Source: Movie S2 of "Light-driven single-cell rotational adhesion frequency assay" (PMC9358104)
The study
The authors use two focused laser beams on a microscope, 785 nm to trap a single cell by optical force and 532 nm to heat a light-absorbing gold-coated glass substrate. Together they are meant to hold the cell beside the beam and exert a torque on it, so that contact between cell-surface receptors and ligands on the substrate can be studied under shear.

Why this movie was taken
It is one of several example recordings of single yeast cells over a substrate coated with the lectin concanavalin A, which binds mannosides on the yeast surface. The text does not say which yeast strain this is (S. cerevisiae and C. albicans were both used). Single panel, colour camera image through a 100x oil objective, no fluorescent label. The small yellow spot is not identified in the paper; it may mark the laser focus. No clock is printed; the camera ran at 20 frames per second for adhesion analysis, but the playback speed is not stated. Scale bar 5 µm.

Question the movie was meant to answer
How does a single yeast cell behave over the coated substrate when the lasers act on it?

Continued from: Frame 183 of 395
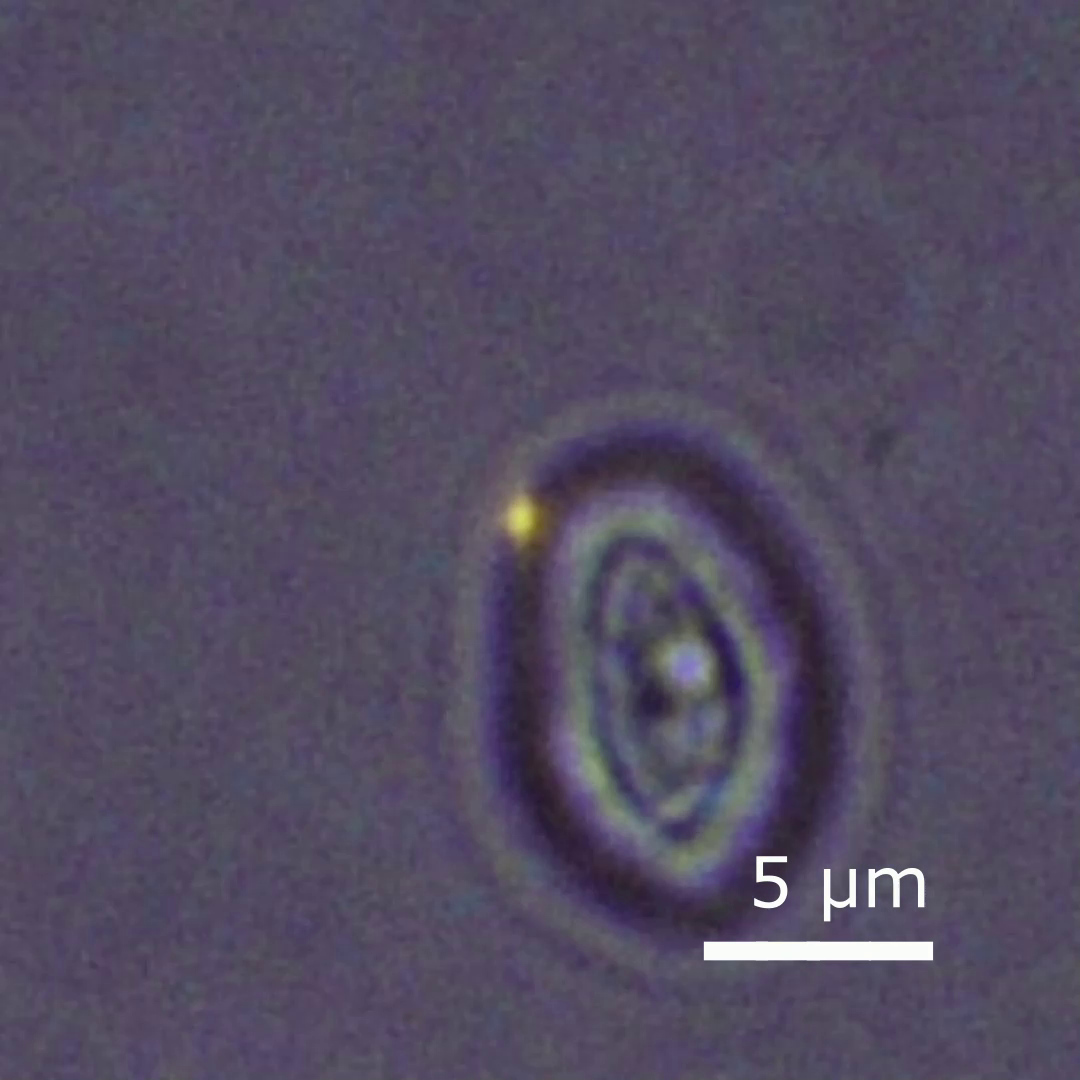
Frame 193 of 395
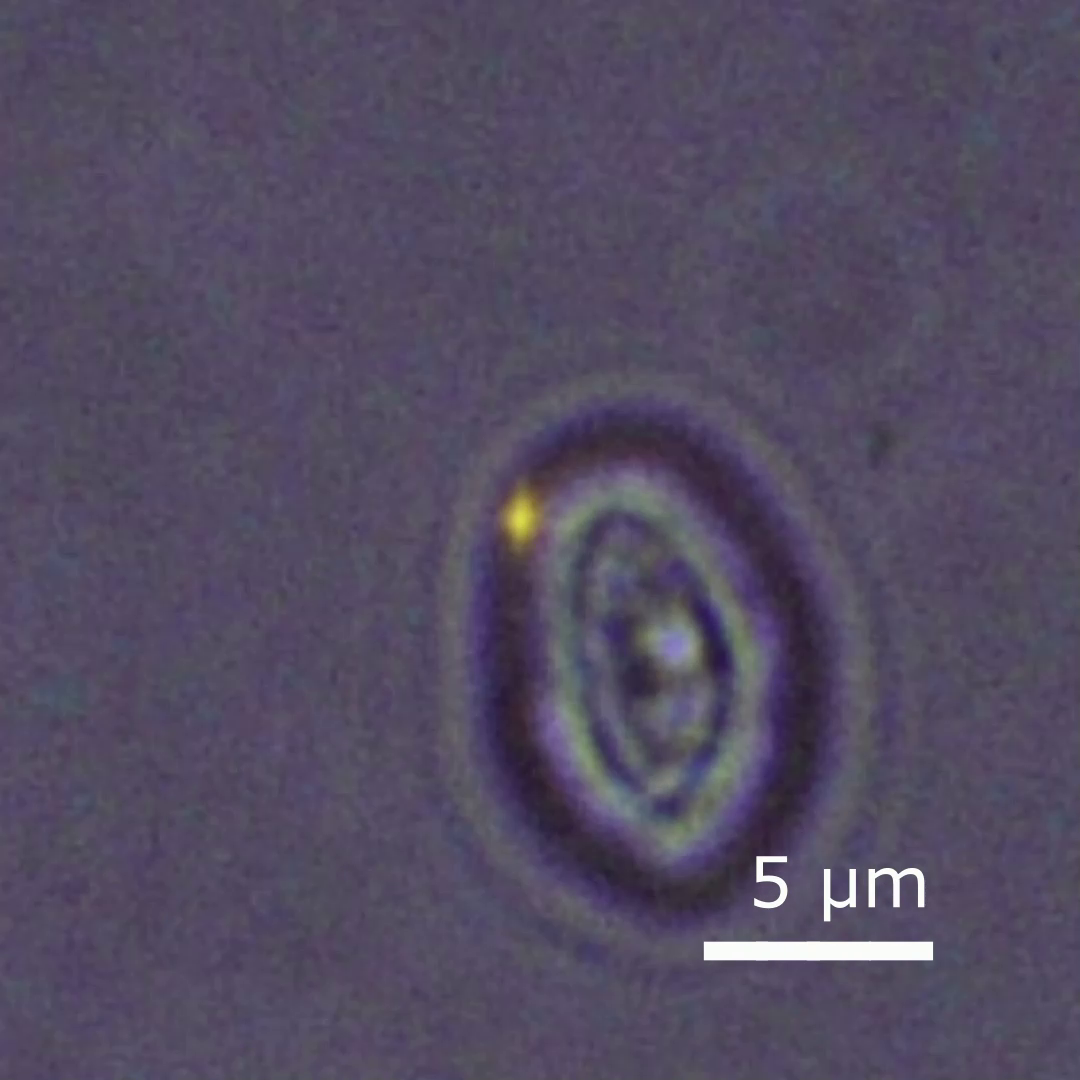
The yeast cell is still being drawn onto the presumed laser focus, with no sign that its wall mannans have caught on the lectin. Its centre advances another 0.5-0.6 µm, to about 4.2 µm from the focus, in fairly even small steps and without a clear pause. The spot now sits within the dark refractile rim, probably still just outside the true wall.

The pace matches the previous interval, although the beam is closer. A steep rise in optical gradient force is therefore not visible yet; a broad pull balanced by drag near the substrate fits, but the motion alone cannot say whether that pull is thermal or optical. The focus lies off the long axis, so a pull concentrated at the near end should turn the cell, yet the axis shifts by only 1-2° and the interior spot keeps its place. This suggests a force spread across the whole body.

One correction: the end farther from the focus looks more tapered here, so "narrower end" was an unreliable name for the leading end.

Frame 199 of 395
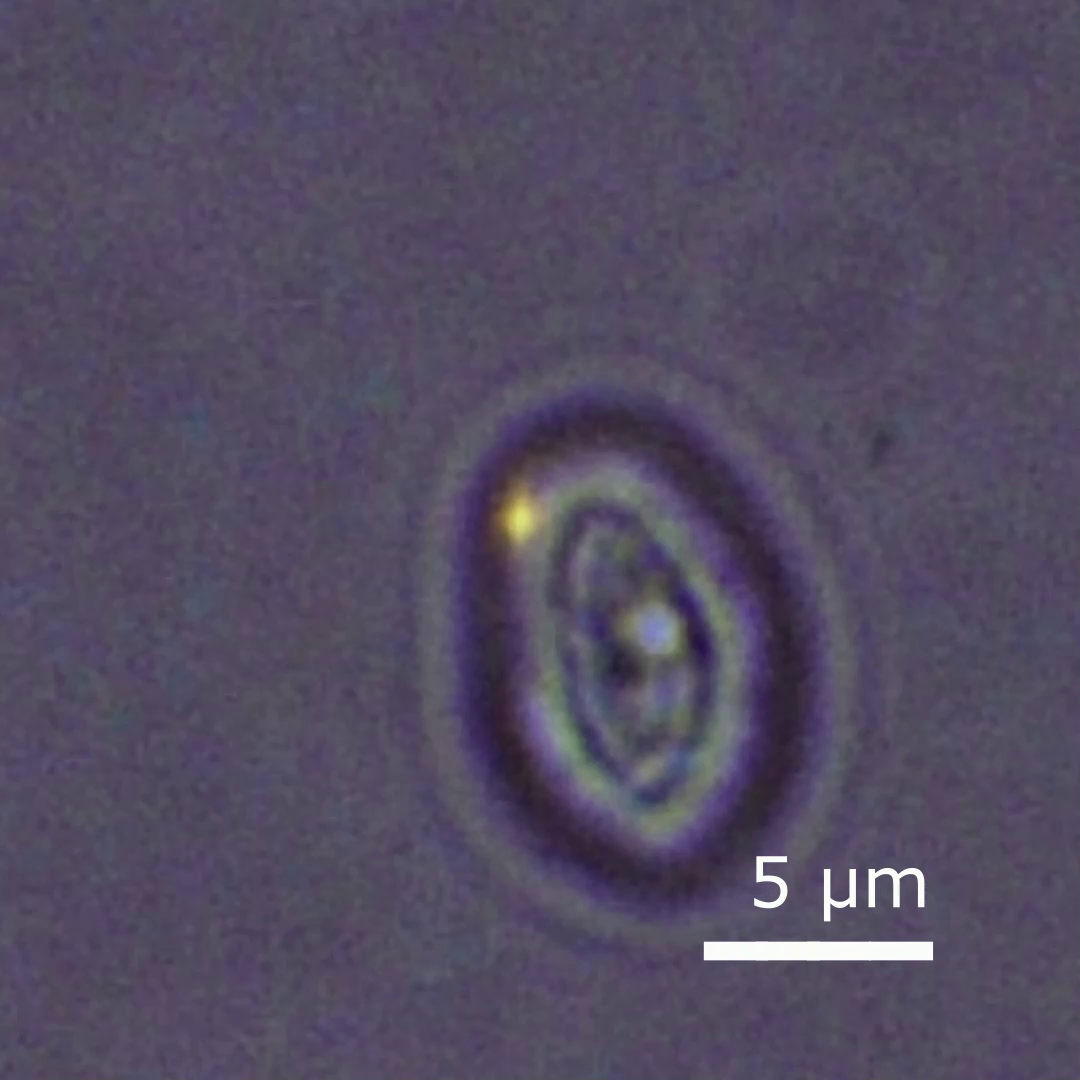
The yeast cell is still being pulled toward the presumed laser focus, with its wall mannans still not anchoring it to concanavalin A. Its centre comes about 0.4 µm closer, to roughly 3.7-3.8 µm from the focus, in small, mostly forward steps. The focus now lies at the inner edge of the dark refractile rim, so the true wall is probably very close to the beam.

The per-frame approach is slightly quicker than over the previous interval. That leaves room for optical gradient force to be taking hold, but six frames are too few to separate a real speed-up from thermal jitter.

The long axis turns by only 1-2°, and the interior bright spot keeps nearly its place in the cell, so the wall is not yet being swept around over the lectin. The cell has not stopped at a stable position relative to the beam either, so this remains capture rather than a rotational adhesion test.

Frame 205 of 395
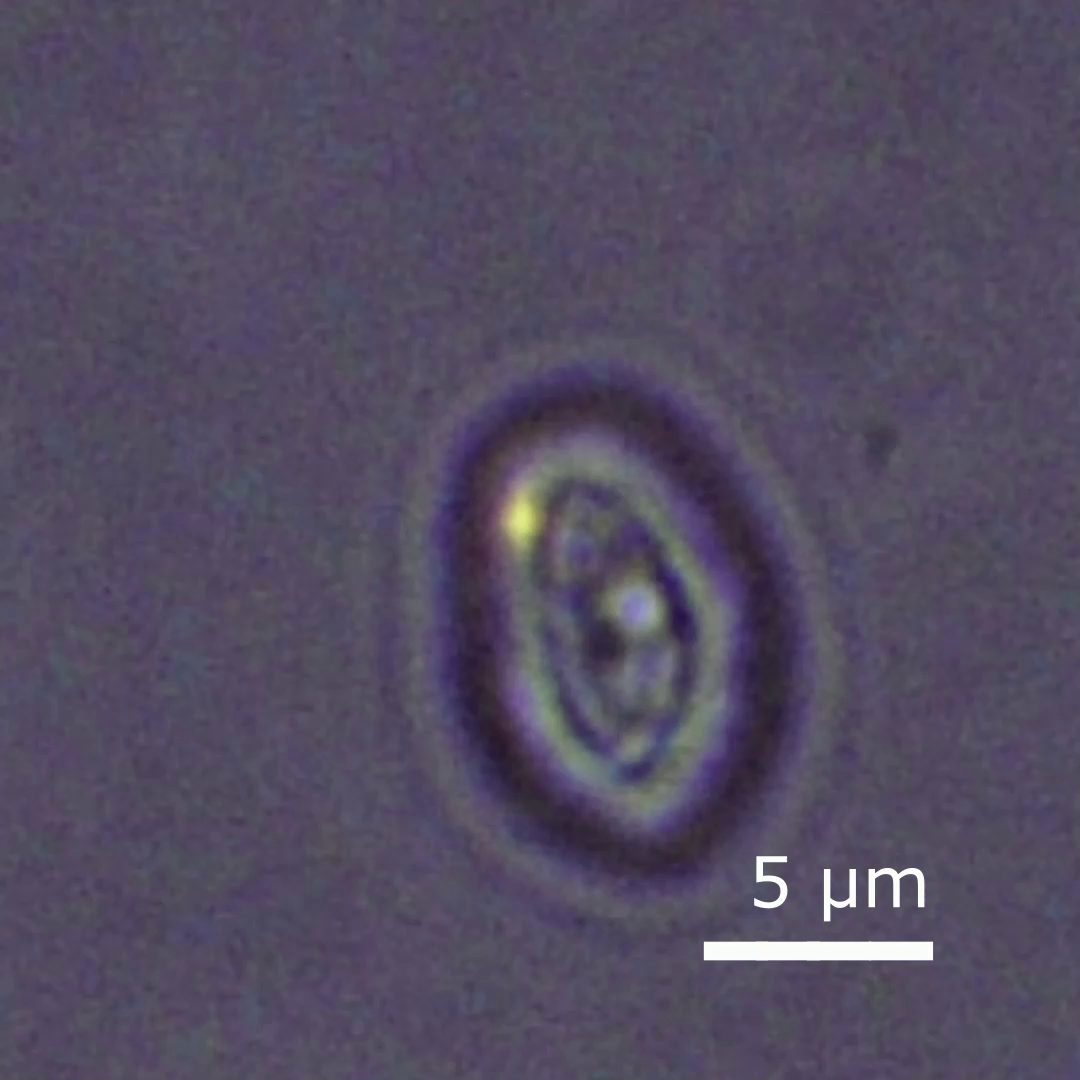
The yeast cell is now being drawn in more quickly, and its near flank has essentially reached the presumed laser focus. Its centre advances about 0.6 µm, to roughly 3.2 µm from the focus, in consistently forward steps. The same number of frames before brought only about 0.4 µm, so the possible speed-up noted last time is holding. This makes optical gradient force on the wall and cytoplasm more plausible, although a steeper thermal flow near the heated gold would do the same.

The focus has crossed the dark refractile rim and sits against the cell's inner outline, near one end. Even with the pull apparently off-centre, the long axis turns by only about 2° and the interior spot keeps its place, so the cell is still translating. A growing cluster of mannan-concanavalin A bonds should have added resistance; the acceleration gives no sign of one.

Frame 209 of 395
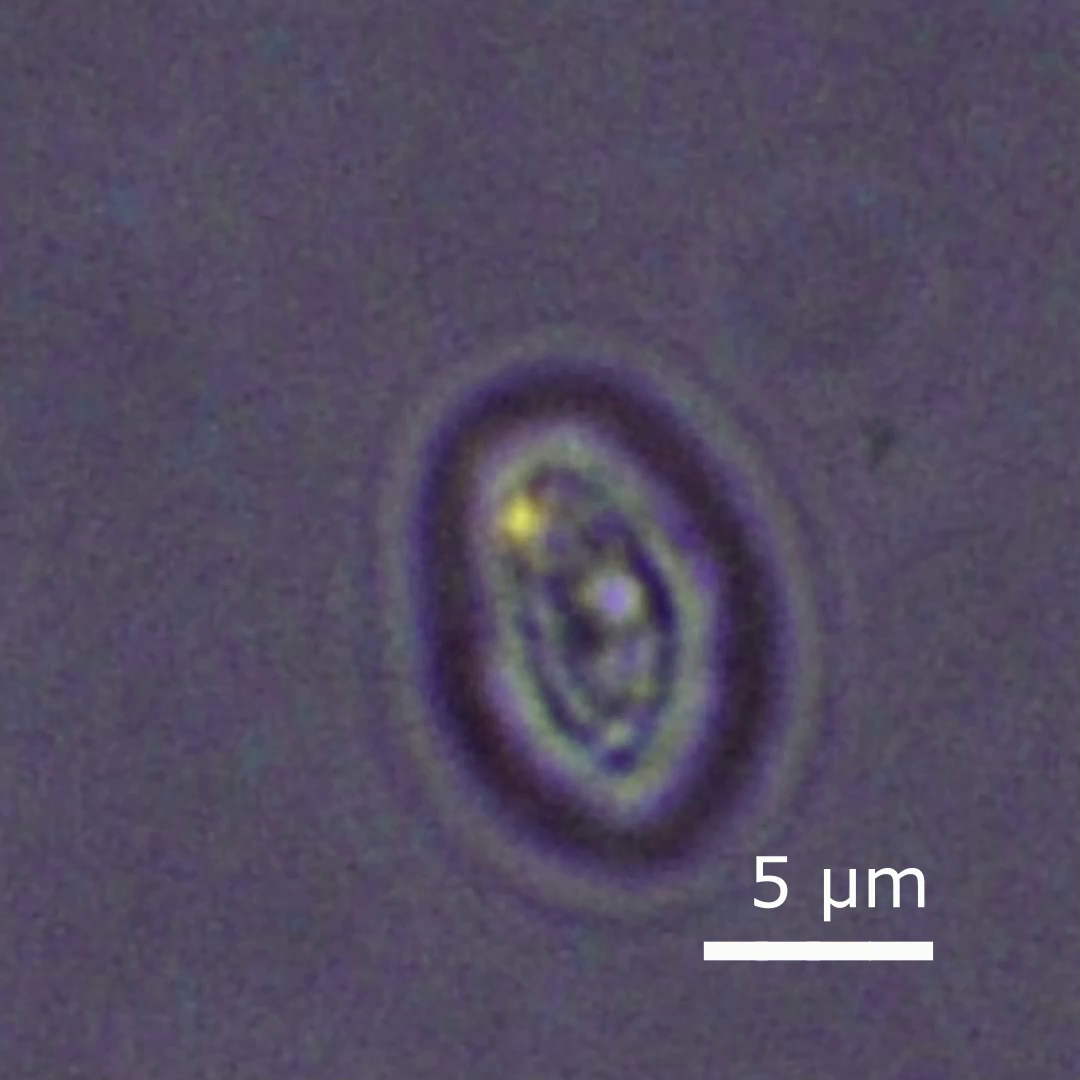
The yeast cell is now being pulled onto the presumed laser focus, with nothing yet stopping it. Its centre advances about 0.5 µm in four frames, to roughly 2.7 µm from the focus. The focus now overlaps the cell's inner dark outline near one end, so some of the beam probably enters the wall and cytoplasm. Both have a higher refractive index than water, making optical gradient force a stronger candidate here, although a steep heat-driven flow is not excluded.

The near end leans further toward the focus by about 2°, making roughly 4° since frame 199, which could be a slight alignment to the off-centre pull or thermal wander. The dark patch beside the interior bright spot fades slightly, possibly because the cell tips or changes height, but focus could do the same. The interior pattern otherwise keeps its place, so the cell is not rolling its wall over the lectin, and no mannan-concanavalin A anchorage visibly slows it.

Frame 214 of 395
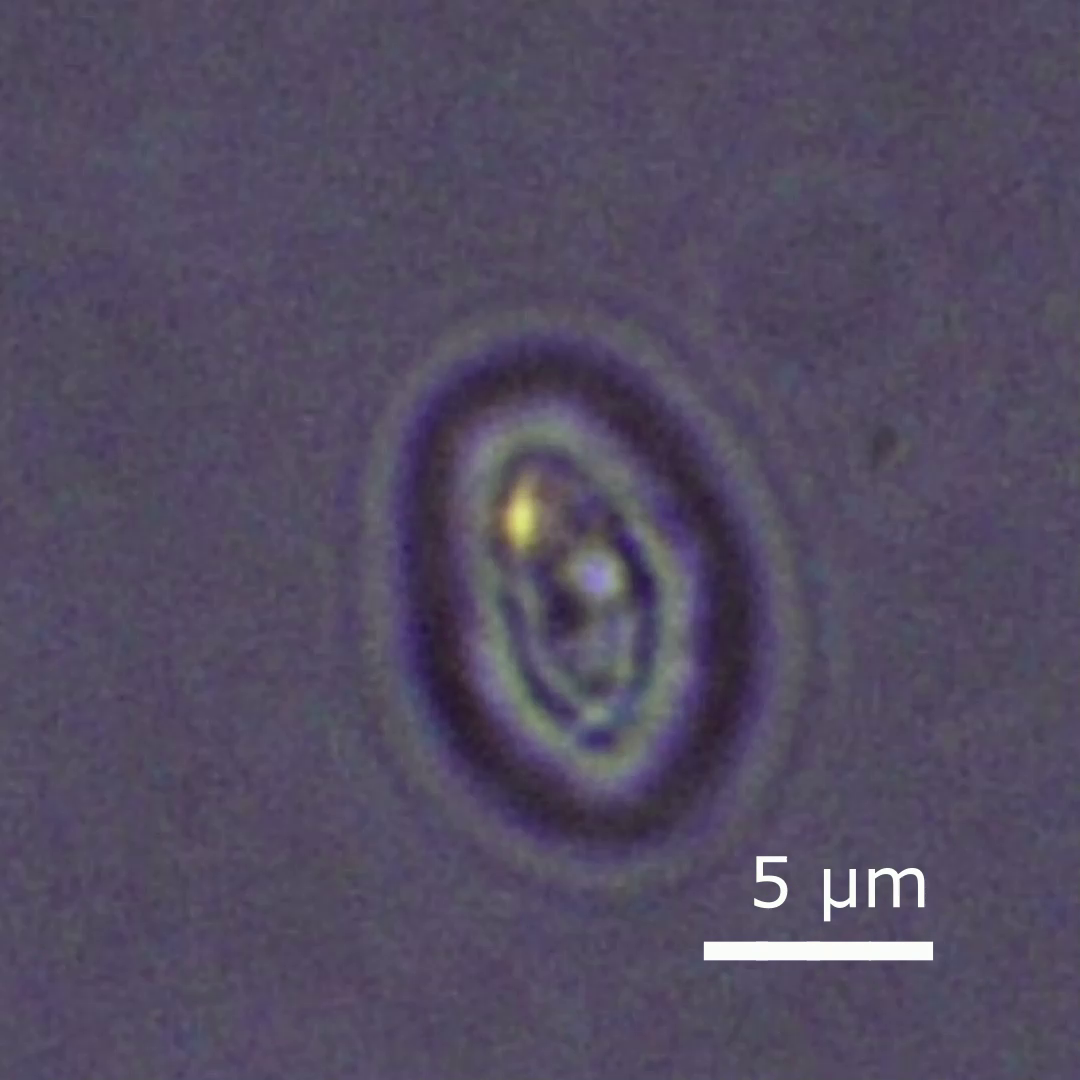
The yeast cell has now been drawn over the presumed laser focus, so light is probably passing through its wall and cytoplasm rather than holding it beside the beam. Its centre moves another 0.6 µm or so, to about 2.1 µm from the focus, which now lies inside the cell's inner outline near one end. The spot stretches roughly along the long axis as the cell covers it, as expected if the refractile cell bends the light. This supports its being real laser light and strengthens the case for a gradient-force contribution.

The pace is similar to the last interval, after a small first step, so the pull is no longer clearly accelerating. Both ends and the interior spot shift together, leaving no rotation beyond the usual wobble. Wall mannans are therefore still neither anchored to concanavalin A nor being swept across it. The dark patch beside the interior spot is distinct again, so its earlier fading was probably flicker, not tipping.

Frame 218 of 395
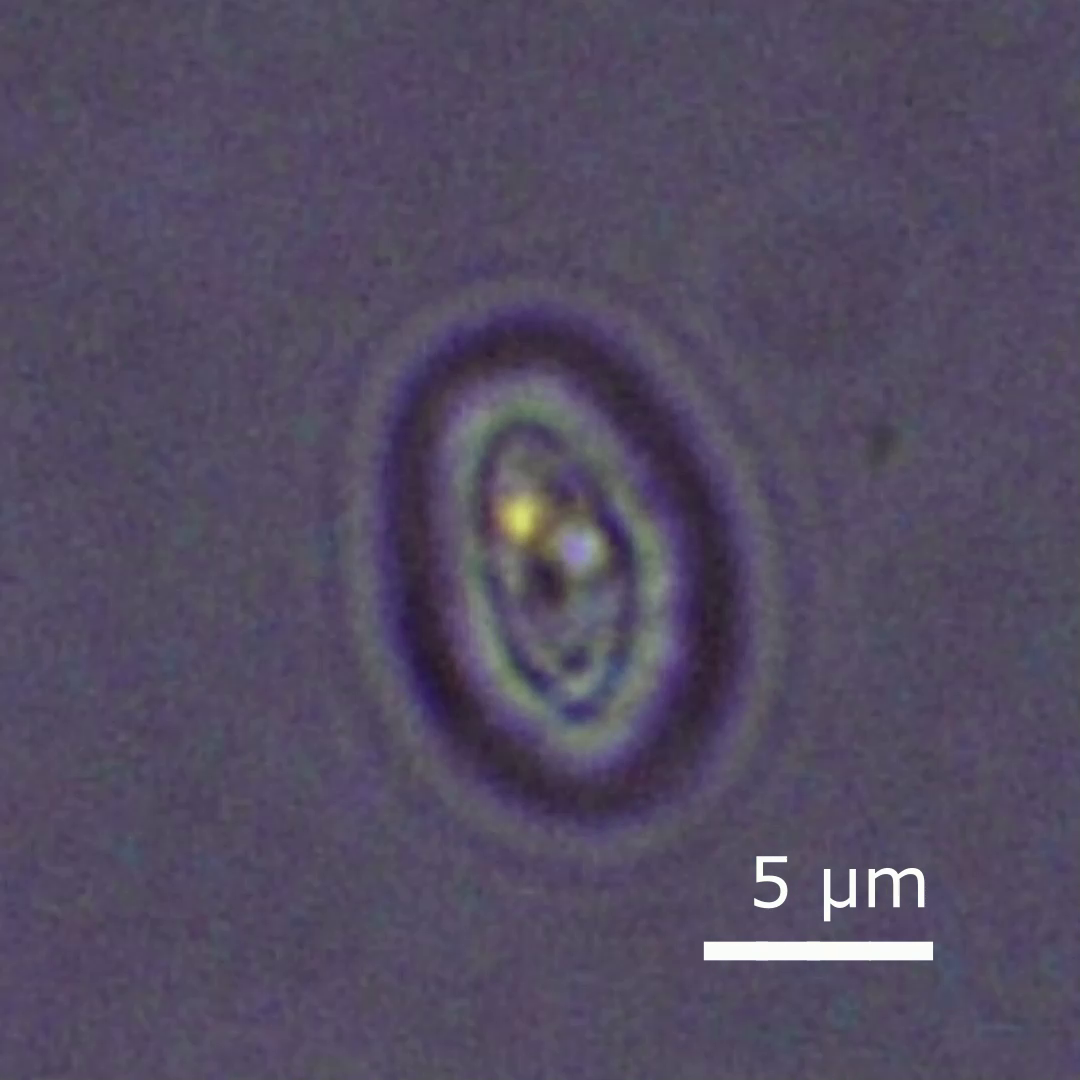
The yeast cell is settling deeper over the presumed laser focus, so optical gradient force now probably acts on wall and cytoplasm together. Its centre advances about 0.7 µm in four frames, to roughly 1.4 µm from the focus, in fairly even steps and slightly faster than in the last interval. The focus stays put while the interior bright spot travels with the cell toward it, which supports that spot being a cell structure or a lens effect of the cell. The stretched laser spot becomes compact again from frame 216, probably because light now crosses a less steeply curved part of the cell than its refractile edge.

Both ends move together and the long axis turns by no more than 1-2°. The cell also stays long in outline, with no sign of tipping upright along the beam, as elongated cells often do in other optical traps. Wall mannans still offer concanavalin A no visible hold, and no rotational shear is being applied yet.

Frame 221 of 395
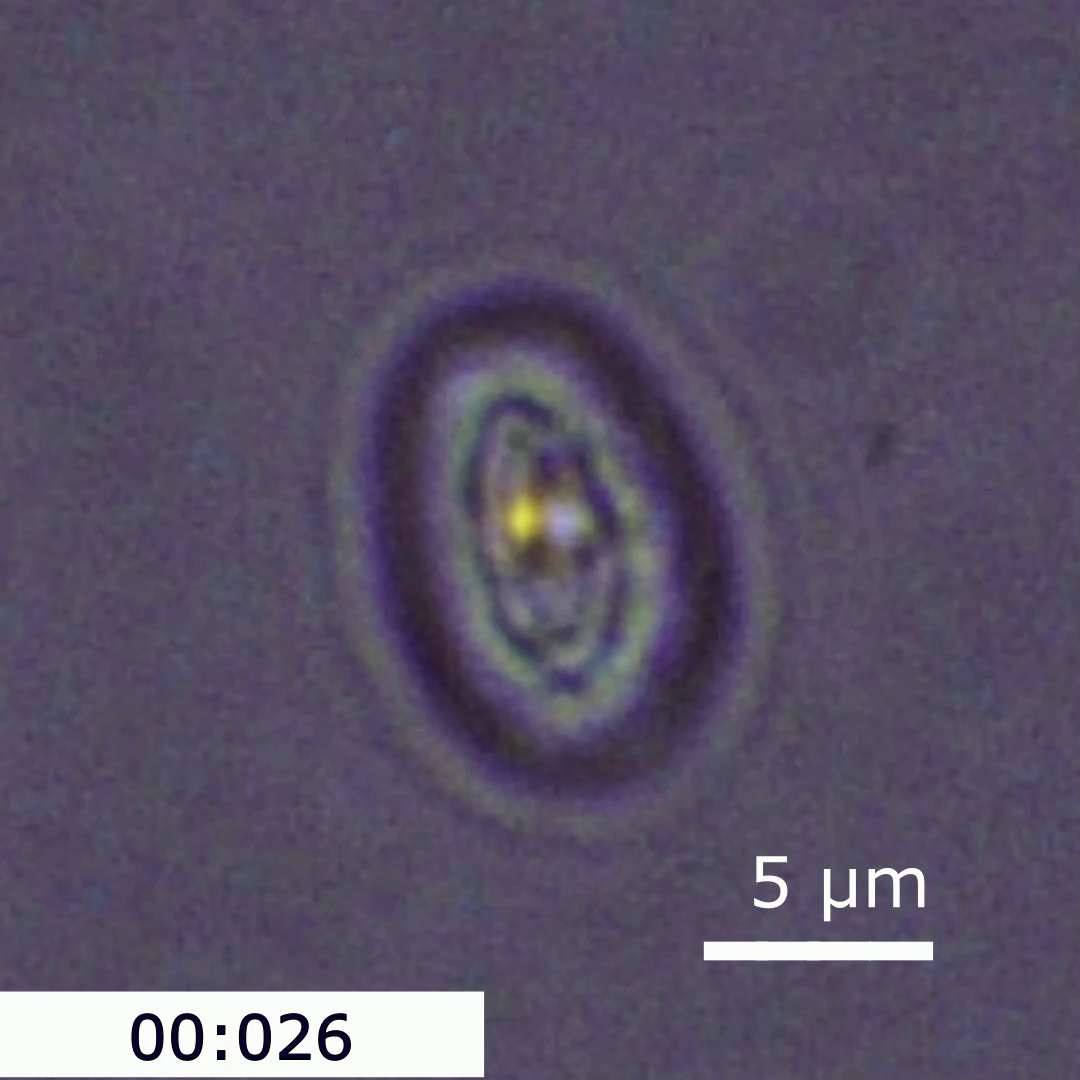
The yeast cell is moving over the presumed laser focus and nearing a centred position, as expected if the beam draws the denser wall and cytoplasm into its brightest region. Its centre advances about 0.6 µm in three frames, to roughly 0.8 µm from the focus, at about the fastest pace so far and with no stop yet. A trapping force should weaken as the cell centres, but converging thermal flow could carry the cell the same way.

What is new is that the interior begins to change within these few frames. Through the whole late approach its pattern held steady; now the dark patch beside the bright spot fades and the inner outline shifts relative to the outer rim, which keeps its size. The cell is probably starting to roll or tip slightly, or changing height, as the beam takes hold of its middle. A roll would bring new mannans down to the lectin, but three frames cannot separate it from a height change. The long axis turns by no more than 2-3° and the cell is not standing upright. Wall mannans still show no lasting hold on concanavalin A.

A clock now appears, reading 00:026. It may open a timed phase of the test, though its units are unclear.

